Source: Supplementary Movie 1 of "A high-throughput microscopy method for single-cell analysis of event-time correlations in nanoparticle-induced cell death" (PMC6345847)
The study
The authors place single human cancer cells (A549 lung or Huh7 liver) on micropatterned adhesion sites, expose them to cationic polystyrene nanoparticles or to the kinase inhibitor staurosporine (positive control for cell death), and time fluorescent marker signals in each cell.

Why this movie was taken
It is an example of the raw array recording, after exposure to 2 µM staurosporine. The cell line is not stated for this movie; it is probably A549. Purple is CellROX, which reports oxidative stress (weak when reduced, bright when oxidised). Yellow is propidium iodide, a nucleic acid dye kept out of cells with an intact plasma membrane. It is one low-magnification view (10x objective in the methods) with no phase contrast shown. Adhesion sites are 30 × 30 µm squares in a lattice with 90 µm spacing. Scale bar 300 µm. Recordings in the study took an image every 10 min for 30 h; this file has 17 frames and no printed clock, so its frame interval is unknown.

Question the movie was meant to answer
How do the two marker signals change over time across the array after staurosporine, and how similar is the timing from cell to cell?

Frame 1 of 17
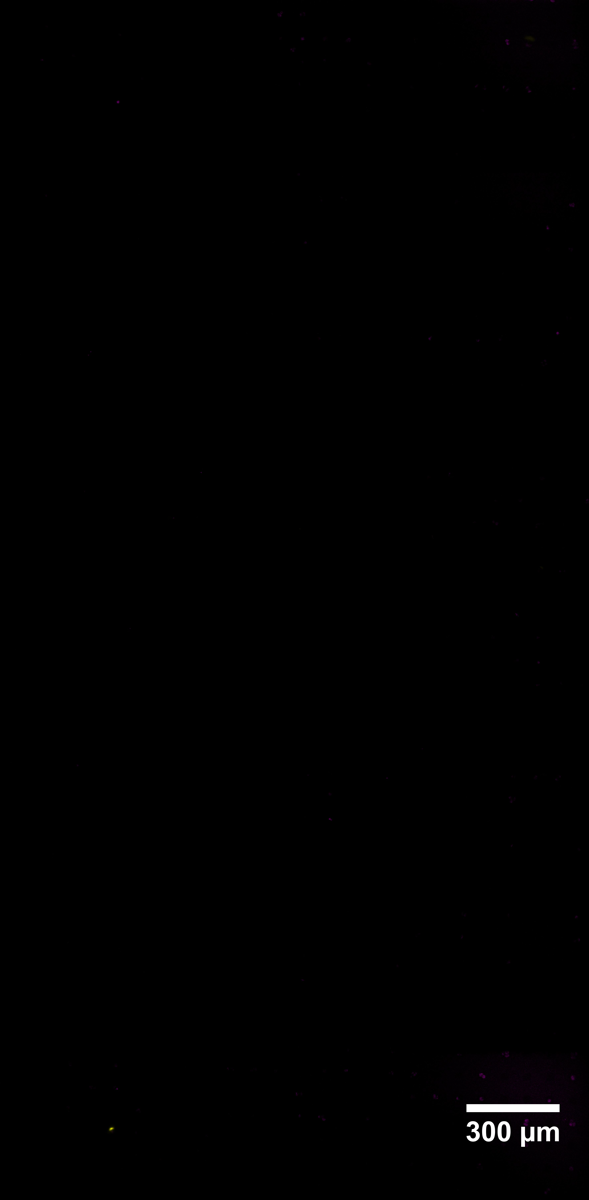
Single human cancer cells, probably A549, each sit confined to an adhesive square that stops them migrating or touching neighbours, so each can be timed as it meets staurosporine. This drug blocks many kinases at once, including those carrying survival signals, and in many cell types it drives mitochondrial apoptosis: outer mitochondrial membranes become permeable, cytochrome c escapes and caspases dismantle the cell. Failing mitochondria can also leak electrons to oxygen, and if the resulting oxidants outrun glutathione and other antioxidants, CellROX brightens. Propidium iodide tests a different step. It reaches nucleic acids only when the plasma membrane gives way, which in cultured apoptotic cells usually comes late, because no phagocytes clear them.

At this point almost the whole population appears to keep its redox balance and its membranes intact. CellROX is faint and confined to scattered cells; those near the lower right look brighter partly because the background is raised there. One cell, or its remains, is strongly propidium iodide-positive, and was probably damaged before the drug could act. Without phase contrast, a dark site could hold a healthy cell or none, so the number of living cells cannot be counted yet. What follows will show whether oxidation precedes membrane failure, and how synchronously.

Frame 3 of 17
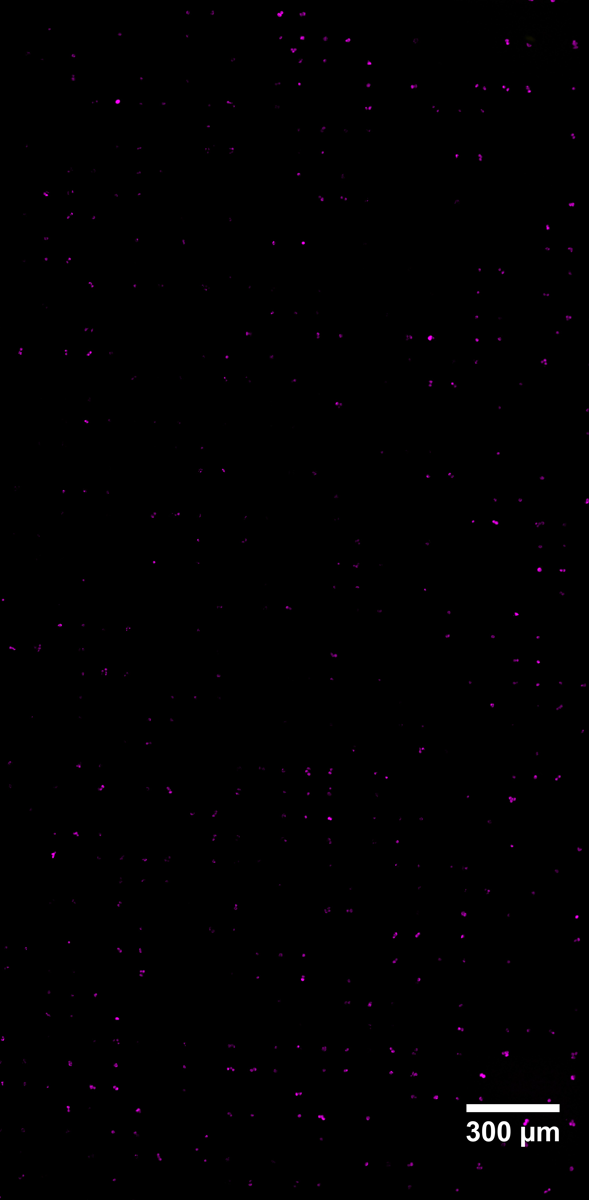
Oxidation is now spreading through the population while plasma membranes still hold. CellROX, barely detectable at first, appears in scattered cells and then in hundreds along the lattice, with no new propidium iodide signal of any strength. So far, the oxidative signal comes before membrane failure. Oxidised CellROX tends to persist, so each cell's brightness probably sums its past oxidant exposure; continued dye uptake could add to the rise, and this movie has no untreated control.

Cells start within a similar window but differ in strength. Most that lit first are still among the brightest, while others on nearby sites remain faint, perhaps reflecting different mitochondrial damage or antioxidant reserves. Some sites hold two or three spots, which could be several cells or parts of one.

The propidium iodide-positive object present from the start shifts by roughly 75 µm, about one lattice step, at frame 2 and is gone by frame 3. It was probably a dead cell already loose from the surface rather than an attached cell that leaked. The early lower-right cells stay bright as the background fades, so their signal was largely cellular.

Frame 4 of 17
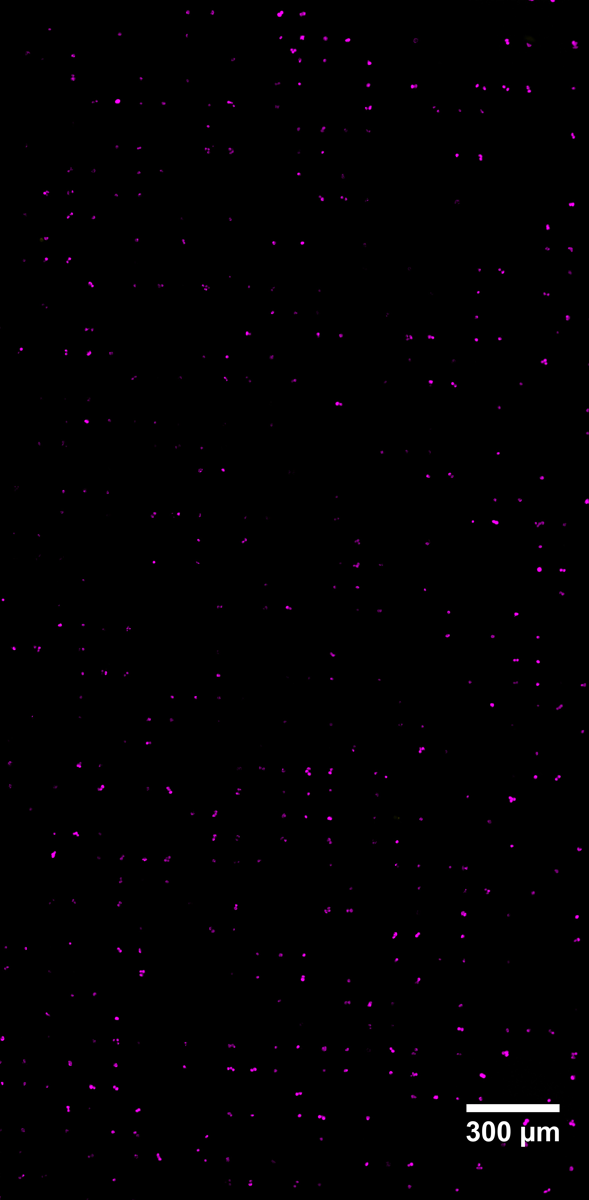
Oxidation is deepening in cells that had already begun, more than it is recruiting new ones. Nine in ten CellROX-positive sites brighten in place, typically by nearly 80%, and many faint ones become distinct, while only a few previously dark sites light up. This graded rise fits oxidant production that keeps outrunning antioxidant defences, probably from damaged mitochondria, although continued dye uptake would look similar. Differences between neighbours persist, so the cells share a broad onset window but not a single trajectory. On several sites with two or three spots, all the spots brighten together, which does not settle whether they are separate cells or parts of one.

Plasma membranes still hold almost everywhere, but the first leaks may be starting at two widely separated sites. In the lower half of the array, a weak CellROX signal has given way to a very faint propidium iodide signal, possibly a cell beginning to leak and losing its oxidised dye. In the upper left, a faint propidium iodide spot appears directly beside a brightly oxidised body that keeps its dye, probably a second cell on the same site. Both are too dim to be sure of yet. A few other weakly positive cells have also faded, so CellROX is not always retained.

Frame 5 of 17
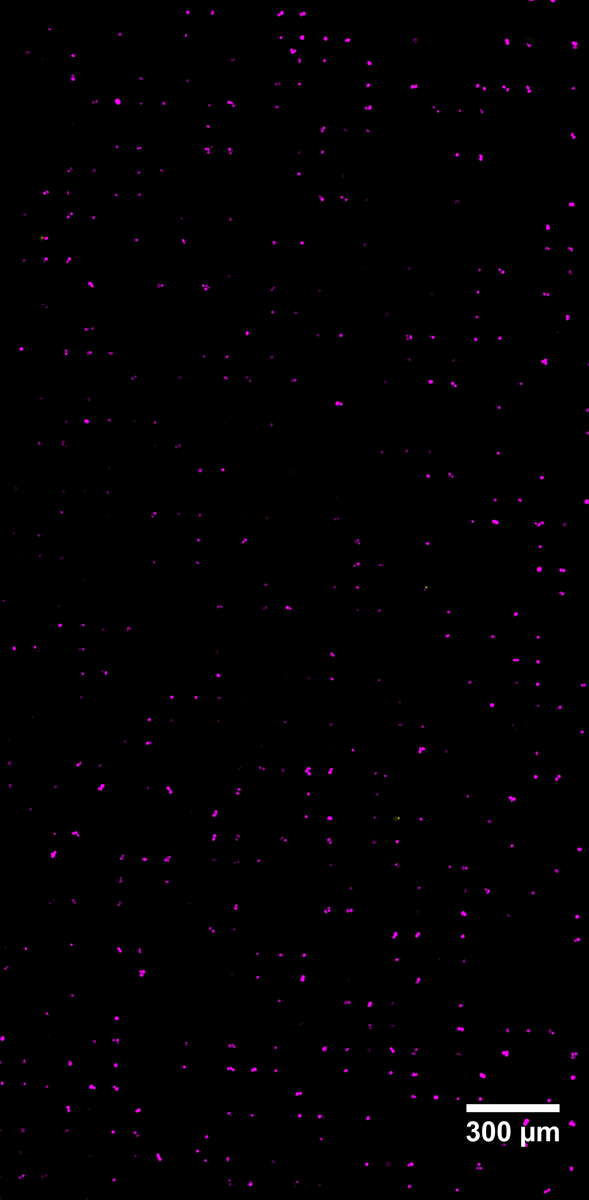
The first few plasma membranes are now failing, while the rest of the population goes on oxidising behind intact ones. Both doubtful leaks are now clear. The one in the lower half of the array shows a compact propidium iodide spot beside a dim haze, and no CellROX. The spot may be condensed chromatin and the haze dye on more dispersed nucleic acid. The one in the upper left brightens next to a strongly oxidised body that does not dim, so these are probably two cells, and the leaking one's own oxidative history is unclear. A third site, near mid-array, turns propidium iodide-positive as its clear CellROX signal falls, so oxidation preceded leakage there. The three are far apart, which suggests that each cell reaches membrane failure on its own schedule.

The lower leaker had oxidised only weakly, while hundreds of more strongly oxidised cells still hold, so strong oxidation does not simply predict early rupture. Elsewhere most cells brighten modestly, with little new recruitment. About 40 sites dim without gaining propidium iodide, perhaps through dye loss or detachment, so fading alone cannot be scored as membrane failure.

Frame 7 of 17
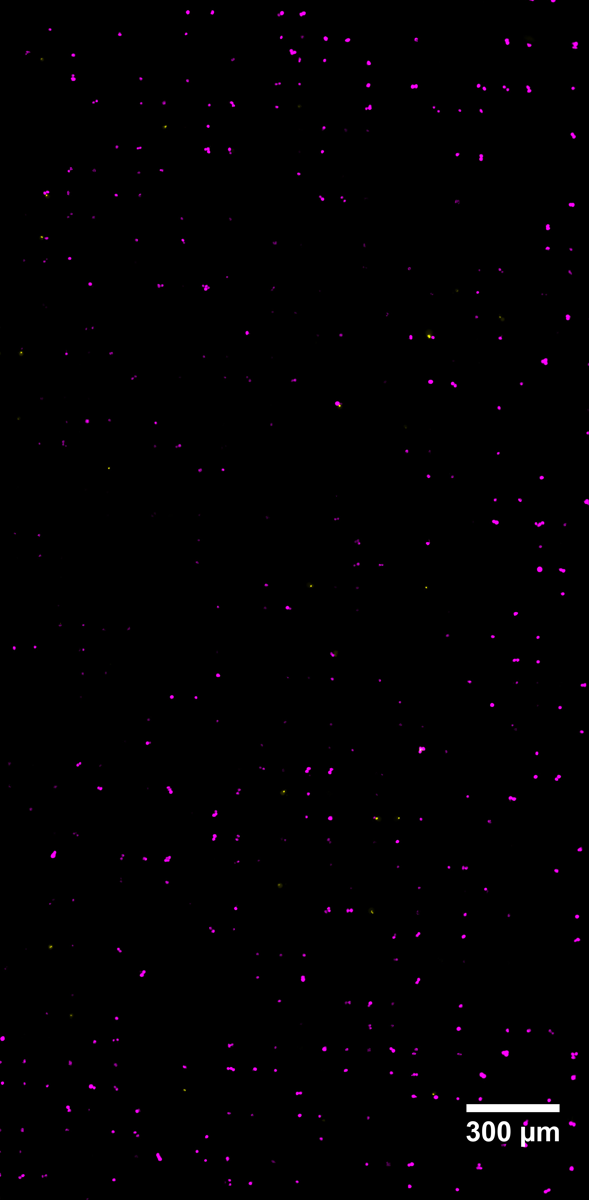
The population has passed from building up oxidised CellROX to losing it, while more plasma membranes fail one by one. Many weak and intermediate cells dim or vanish, whereas the brightest mostly stay lit, though saturated display could hide a fall in those. Most fading cells gain no visible propidium iodide, so CellROX loss outpaces detected rupture. Probable causes include falling oxidant production, dye escape or export, detachment and photobleaching; the movie cannot separate them.

Propidium iodide now marks roughly 20 scattered sites, with no front spreading between neighbours, which supports cell-autonomous timing. Some signals begin as faint haze and sharpen or brighten, as expected when dye gradually reaches nucleic acids.

Routes differ. Several leaking sites showed no clear CellROX at frame 5, so oxidation before leakage is not established for every cell. A few strongly CellROX-positive sites now also carry propidium iodide, so strong oxidation does not protect against rupture, although these may hold two cells in different states.

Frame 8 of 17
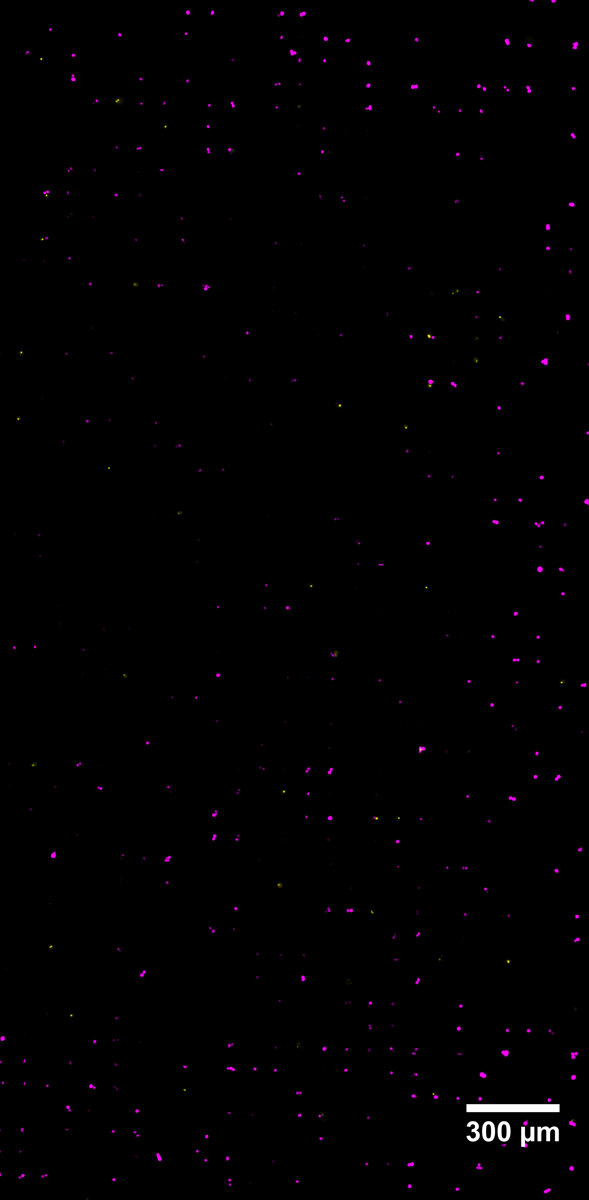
Membrane failure is spreading site by site while the oxidised CellROX signal keeps draining away. About 17 new propidium iodide signals appear, bringing the total to nearly 40. They are still scattered and often lie beside sites without the signal, as expected if each cell fails on its own clock.

Most new leakers were dark or barely visible in CellROX one frame ago. Dark sites therefore did hold cells or remains, and some cells probably lose oxidised dye well before their membranes become permeable. In contrast, one strongly oxidised body above mid-array, which has had a propidium iodide spot beside it since frame 6, loses nearly all its CellROX within this interval. If both belong to one cell, oxidised dye outlasted the first leak; two cells sharing the site would explain it equally well. At another site propidium iodide appears beside a bright CellROX body that does not dim.

Several bright cells now dim sharply without propidium iodide, so the decline is reaching high signals too. In one earlier leaker, diffuse propidium iodide has resolved into a compact spot, possibly nuclear material condensing or the surrounding dye-bound nucleic acid being lost.

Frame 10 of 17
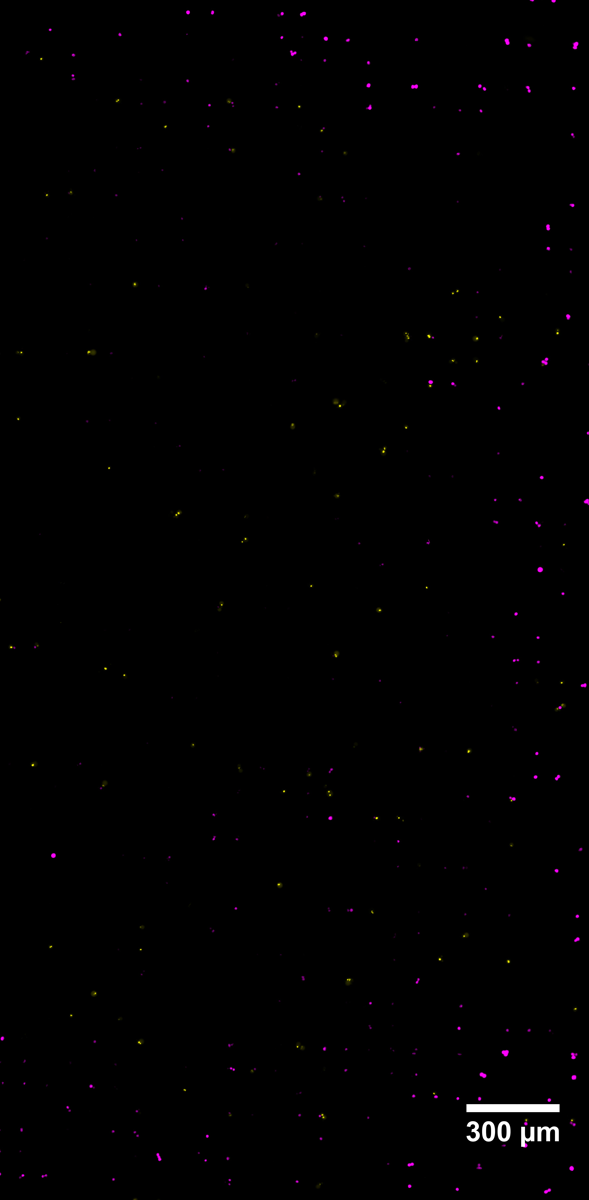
Membrane failure is now overtaking oxidation as the main visible event: nearly 80 sites carry propidium iodide, about twice as many as before, while CellROX keeps falling with no clear new onset. In the lower half of the array, one oxidised cell dims first and then gains a propidium iodide haze. Another carrying both signals loses CellROX and keeps propidium iodide, so dye loss can precede or overlap leakage. A few leakers now show paired compact spots, some after a haze. Most of these sites already held two CellROX bodies when that dye was bright, so two cells, each with its own condensed chromatin, explain many pairs at least as well as one fragmented nucleus.

The two signals differ in how they are arranged. Bright CellROX persists mainly near the right, upper and lower margins, and neighbouring sites lose it at similar times, which points to a shared regional influence such as local medium, drug access or light dose. Leakage shows no such pattern yet: adjacent sites leak no closer together in time than chance would give, and the margins are not clearly behind the interior. So far, membrane failure still looks like each cell's own clock.

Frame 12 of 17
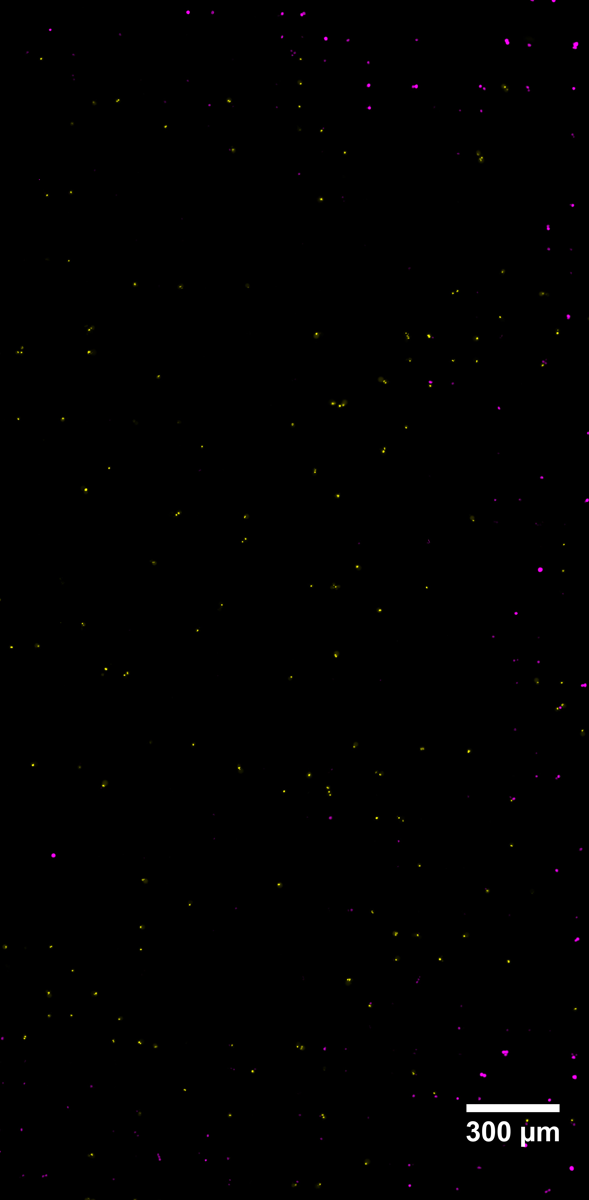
Membrane failure is still accelerating: about 130 sites now carry propidium iodide, up from nearly 80, and most earlier leakers keep it. New leakers appear in all parts of the array. They roughly double in the lower left and increase along the lower margin, so at least some cells there were delayed rather than resistant. The upper and lower margins now begin to lag, with about a fifth of their sites leaking against nearly a third elsewhere. Bright CellROX also lingers mainly near the right and upper margins.

Near the right margin, one strongly oxidised cluster loses more than half of its remaining CellROX beside a propidium iodide spot that was already present at frame 10 and barely changes. Dye escaping through a failing membrane could contribute, but the cluster had begun to dim earlier and may hold more than one cell. A nearby cell abruptly loses nearly all its CellROX without propidium iodide, so the two losses are not one obligatory step. In the interior, several leakers go from faint haze to compact spots within one or two frames, probably as dye-bound nucleic acid disperses and condensed chromatin remains. A few very bright CellROX spots barely change, perhaps because they are saturated, or are dye-holding remains.

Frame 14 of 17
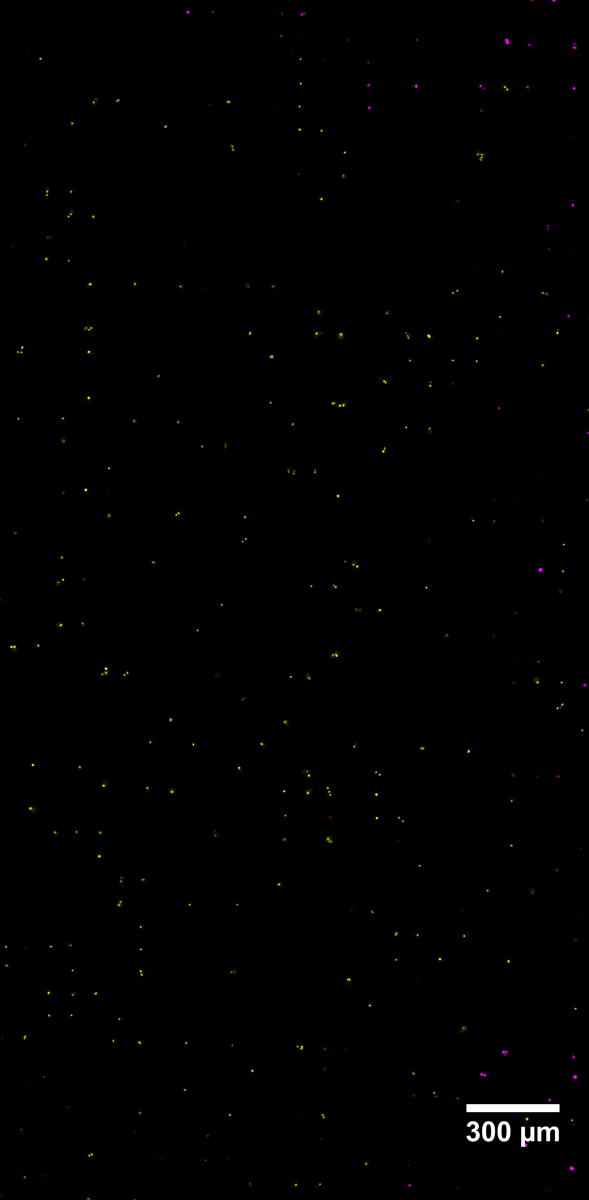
Membrane failure continues at a steady pace, and propidium iodide now marks about 200 sites. The left side, until now level with the rest of the array, gains new leakers slightly faster and moves a little ahead. Almost all new leakers were already dark in CellROX, so their oxidised signal probably disappeared several frames before their membranes became permeable. Some adjacent sites fail within the same one or two frames, but no more often than chance would give, so these runs are not evidence of a signal passing between neighbours. The clear regional difference is at the upper and lower margins, where under a quarter of sites leak against almost half in the middle of the array. The upper-right cells lag most.

In the lower left, several new leakers go from haze to brighter, more compact propidium iodide spots within a single frame, so dye entry and nuclear labelling are fast compared with the wait beforehand.

CellROX drains further, even from late holders along the lower and right margins. One isolated, very bright cell on the left collapses within one frame and vanishes without propidium iodide at its site. Abrupt dye release or detachment could explain this, so its earlier stability did not mean inert remains.

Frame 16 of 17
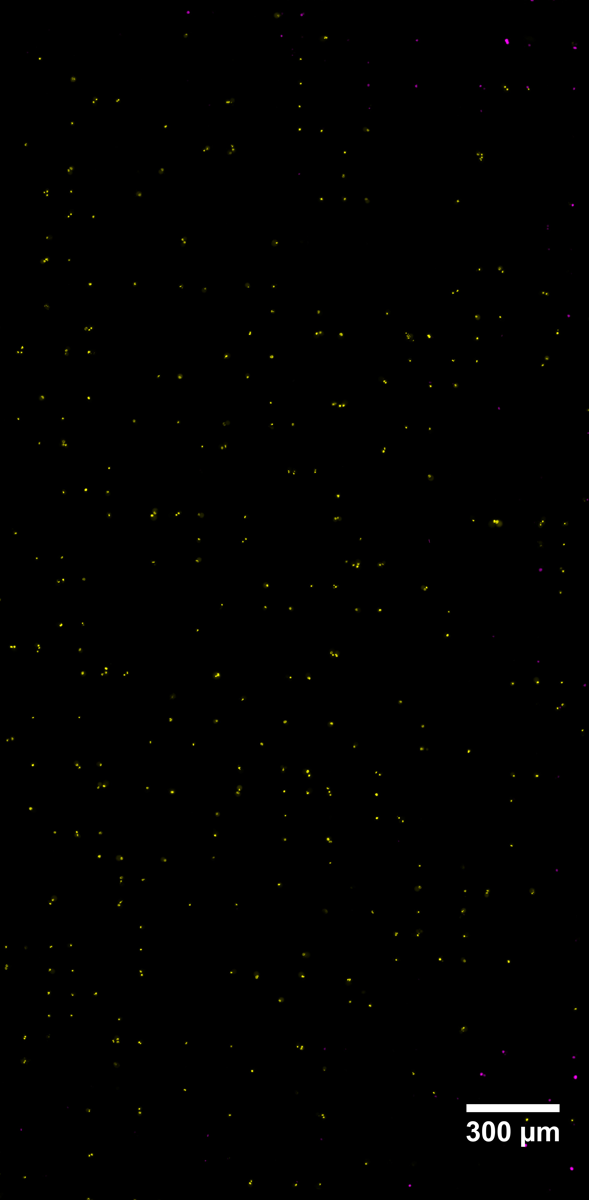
Membrane failure is still running through the population with no sign of a plateau: propidium iodide now marks about 285 sites, and the last interval adds more than any before it. Many new leakers fill gaps beside earlier ones, and nearly all were dark in CellROX, so a good share of those silent neighbours held cells that were simply later. This looks like a broad spread of individual delays, shifted later at the upper and lower margins.

One dark site near the right margin goes from faint haze to a bright spot and then to paired bright spots within the haze, as dye progressively labels nucleic acid, in two cells or in a fragmented nucleus.

The last CellROX holders are also giving way. In the upper right, most dim without propidium iodide. At one site there, which held two CellROX spots, propidium iodide takes the place of one while the other stays oxidised, so leakage is reaching this lagging region one body at a time. The long-stable bright cell on the right falls over two frames to about a third of its signal without propidium iodide, making it unlikely to be inert debris.

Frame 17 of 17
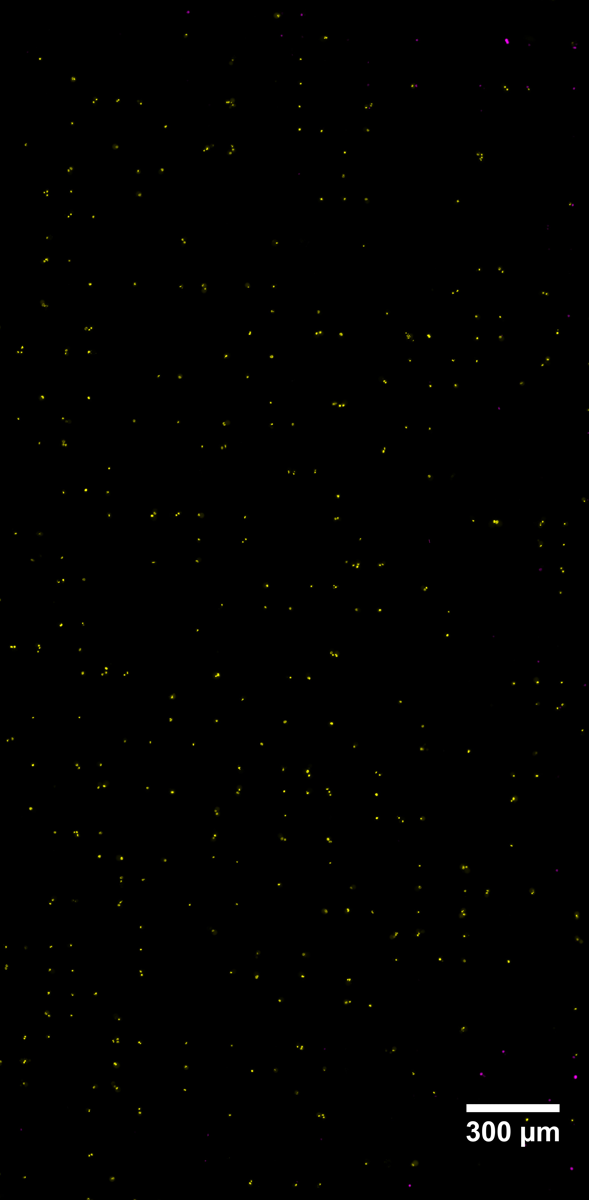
Plasma membranes are still failing when the recording ends, so the slowest cells' death times remain unknown. Propidium iodide marks about 325 of the roughly 515 sites that ever gave a signal, and new ones keep appearing in dark sites, proportionally most along the right margin. Several faint hazes become bright single or paired spots in one frame, while a few established leakers lose haze and keep a compact spot, probably condensed chromatin.

The late oxidisers are joining in. In the upper right, propidium iodide appears beside a CellROX spot that is still oxidised. Near the lower-right margin, a propidium iodide spot appears beside dimming CellROX. In both, one cell may carry the two signals or two cells may share the site. A few very bright CellROX cells barely change.

Across the movie, CellROX rises within a fairly shared early window, with nine in ten oxidising sites lit by frame 4, then fades, while membrane failure is spread over most of the remaining frames. Staurosporine probably starts a common stress whose final step depends on each cell's reserves and local conditions. Without an untreated control, this order does not show that oxidation causes rupture.

